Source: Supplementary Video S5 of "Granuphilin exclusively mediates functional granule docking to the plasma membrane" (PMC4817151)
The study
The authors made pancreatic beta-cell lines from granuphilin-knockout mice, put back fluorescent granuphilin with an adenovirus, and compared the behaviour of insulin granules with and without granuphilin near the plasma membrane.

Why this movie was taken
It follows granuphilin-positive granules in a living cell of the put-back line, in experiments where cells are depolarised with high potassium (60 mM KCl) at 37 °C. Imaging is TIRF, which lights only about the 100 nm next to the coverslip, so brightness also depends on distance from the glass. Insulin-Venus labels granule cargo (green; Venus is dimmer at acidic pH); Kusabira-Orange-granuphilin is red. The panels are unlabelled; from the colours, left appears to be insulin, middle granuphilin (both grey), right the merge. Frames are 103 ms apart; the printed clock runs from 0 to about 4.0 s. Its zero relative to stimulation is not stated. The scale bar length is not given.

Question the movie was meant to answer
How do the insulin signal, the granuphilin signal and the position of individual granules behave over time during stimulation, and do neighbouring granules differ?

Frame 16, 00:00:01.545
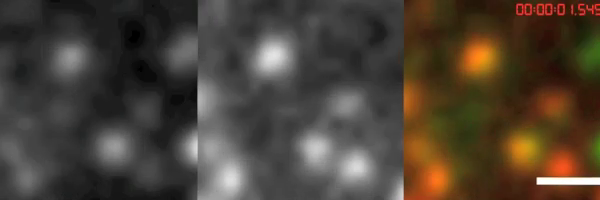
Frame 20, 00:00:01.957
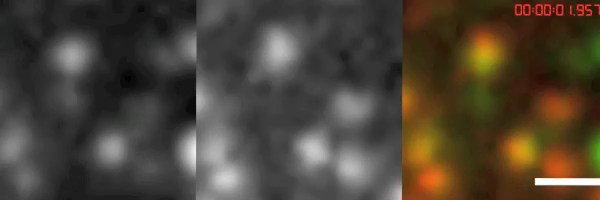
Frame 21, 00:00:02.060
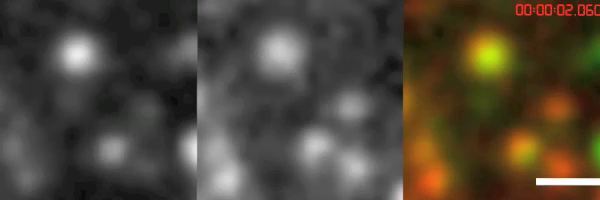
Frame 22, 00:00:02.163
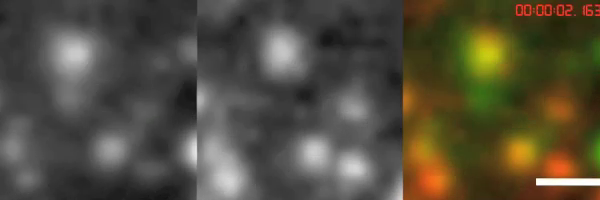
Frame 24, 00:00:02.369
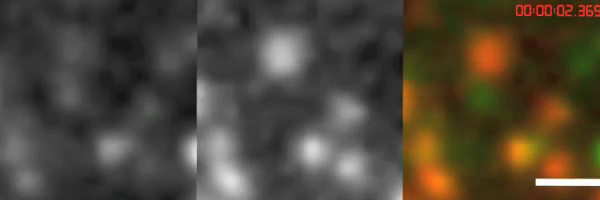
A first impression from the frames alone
Granuphilin on the fusing granule weakens and shifts one frame before the Venus flash. Seen: granuphilin is a compact, bright spot through 1.75 s. It is slightly displaced from insulin at 1.85 s and is weaker and shifted at 1.96 s. The large Venus jump comes only at 2.06 s, when the granuphilin spot is rounder and broader; it does not regain its earlier peak. Known: granuphilin holds Rab27a granules to syntaxin-1a with Munc18 and restrains fusion. Inference: the tether or clamp may rearrange or partly let go about 100 ms before the pore opens, so granuphilin rearrangement would come before fusion rather than result from it. This is one event, and the lead is one frame.

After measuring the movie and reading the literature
Granule shifts just before it releases insulin
In one filmed insulin granule, the granuphilin spot jumped sideways and dimmed about a tenth of a second before the release flash, but the granule itself was moving too; the paper already plots such movement, and its averages show no granuphilin loss before the flash.

Two things limit this report first. The deciding test, simultaneous two-colour imaging at 10-20 ms over many events, cannot be run here; and the exposure order of the two colours is not stated.

Granuphilin ties insulin granules to the plasma membrane and holds them back from fusing. The first reader proposed that this tie loosens about 100 ms before the granule opens.

The pixels support most of what was seen, in 1 of 1 fusing granule. In frame 20 the granuphilin core falls about 4 SD and its centre jumps 8.9 px against a median step of 2.3 px. None of four non-fusing neighbours makes such a jump. The flash comes in frame 21. The offset claimed for frame 19 is within earlier scatter.

The meaning is weaker. Insulin moves the same way, about half as far in frame 20, and has caught up in frame 21. So the granule moves as a whole. Over a wide area the granuphilin dip is gone one frame later, although the core stays dim. Methods name one camera and switched lasers, and the laboratory later called the method sequential. A lag of part of a frame could explain the lead, but this is untested. Against it, insulin is barely brighter in frame 20, and the separation then exceeds every earlier frame.

Other movies give no clear repeat (0 of 4). In S3, at about 0.3 s per frame, 71 candidate flashes show no granuphilin change one frame early (+1.5 ± 2.0%); the 27 clearest show -5.3 ± 2.8%, with about 8 of 27 dropping over 13%, against 14% of control tracks. A subset chosen afterwards drops 7-11%; its complement does not. Step length does not rise before the flash in S3, so neither reading's motion is confirmed there.

The solid part is already in the paper. It says granuphilin-positive granules become more mobile just before fusion, citing this video, and suggests that fractional granuphilin dissociation might free them. Figure 4b plots this in 36 granules, with insulin already rising at -0.1 s. Figure 4a, averaging 147 granules, shows granuphilin flat until zero, then down 11%. That speaks against a general early loss, provided its axis, labelled minutes, means seconds. A later paper attributes the loss to lateral diffusion on fusion.

What is left as new is a one-event dimming and offset, one frame early. Most likely this granule began to move, and perhaps to open, during frame 20 and was sampled slightly differently in two colours. A real rearrangement of granuphilin in some granules is not excluded.

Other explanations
1) Granuphilin partly lets go or rearranges before the pore opens (first reader). Probability 0.15. FOR: core dimming near 4 SD that persists; excess separation; in S3 about 8 of 27 clear flashes drop over 13% one frame early, against 14% of control tracks; a subset chosen after looking (insulin not yet raised) gives -7 to -11% (n = 5-18, about 1-3 SEM, aperture-dependent). AGAINST: all 71 S3 candidates are flat; in the complementary subset granuphilin is -2 to +8%; Fig. 4a's mean of 147 responders is about 1.0 at the last point before zero and falls 11% only at zero; the wide-aperture signal returns in frame 21.
2) Granule motion, tilt or axial wobble before fusion, without granuphilin release. Probability 0.2. FOR: shared displacement; Fig. 4b. AGAINST: axial retreat should dim insulin too and does not, though early neutralisation could mask it.
3) Camera noise, deconvolution or compression. Probability 0.1. FOR: controls have peak drops of 10-14% at other times and one 6.5 px separation; the fusing granule itself has 4 of 30 scored frames with a drop over 13% (frame 20 and later ones). AGAINST: the 8.9 px step is unique and the shift persists for several frames.

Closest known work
NEAREST: PMC4817151 (source; opened). Same movie; pre-fusion motility plotted; granuphilin loss dated to fusion. What is left as new: only a one-event dimming and offset one frame before the flash, which its averages do not show.
PMC10511056 (opened in passages): same laboratory and probes; KuO-granuphilin 'abruptly decreased' upon resident exocytosis 'due to lateral diffusion along the plasma membrane'; Munc13b accumulates about 2-3 s before fusion. Differs: the pre-fusion change is in Munc13b.
PMC9988257 (opened in passages): same imaging, called sequential; counts granuphilin-positive fusions; no aligned granuphilin time course in the passages read.
PMC8233335 (opened in passages): nanoscale map of granuphilin-a on docked vesicles in fixed, unroofed PC12 cells; no fusion time course in the passages read.
PMC13452794 (opened in passages): Munc18 isoforms; granuphilin only mentioned as a tether.
The chromaffin motility paper cited as ref. 25 was not identified or opened.

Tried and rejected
Free-width Gaussian fits were unstable (width hit its bound) and were replaced by centroids and apertures.
Montage jitter is 1-2 px and cannot give a 9 px step confined to one granule.
The merge panel repeats the shift but is not independent.
The 'rounder, broader' spot at frame 21 was not tested: the width inside a fixed aperture was insensitive (5.9-6.2 throughout).
In S3 the aligned test finds the flash and the known loss after fusion (-20% at five frames after), and 273 control tracks stay at 1.00-1.02, so it can see a change of that size. It did not find the motion increase of Fig. 4b, so it cannot be used to test the shift.
S3 subsets by flash size, aperture and prior insulin gave opposite signs before fusion.

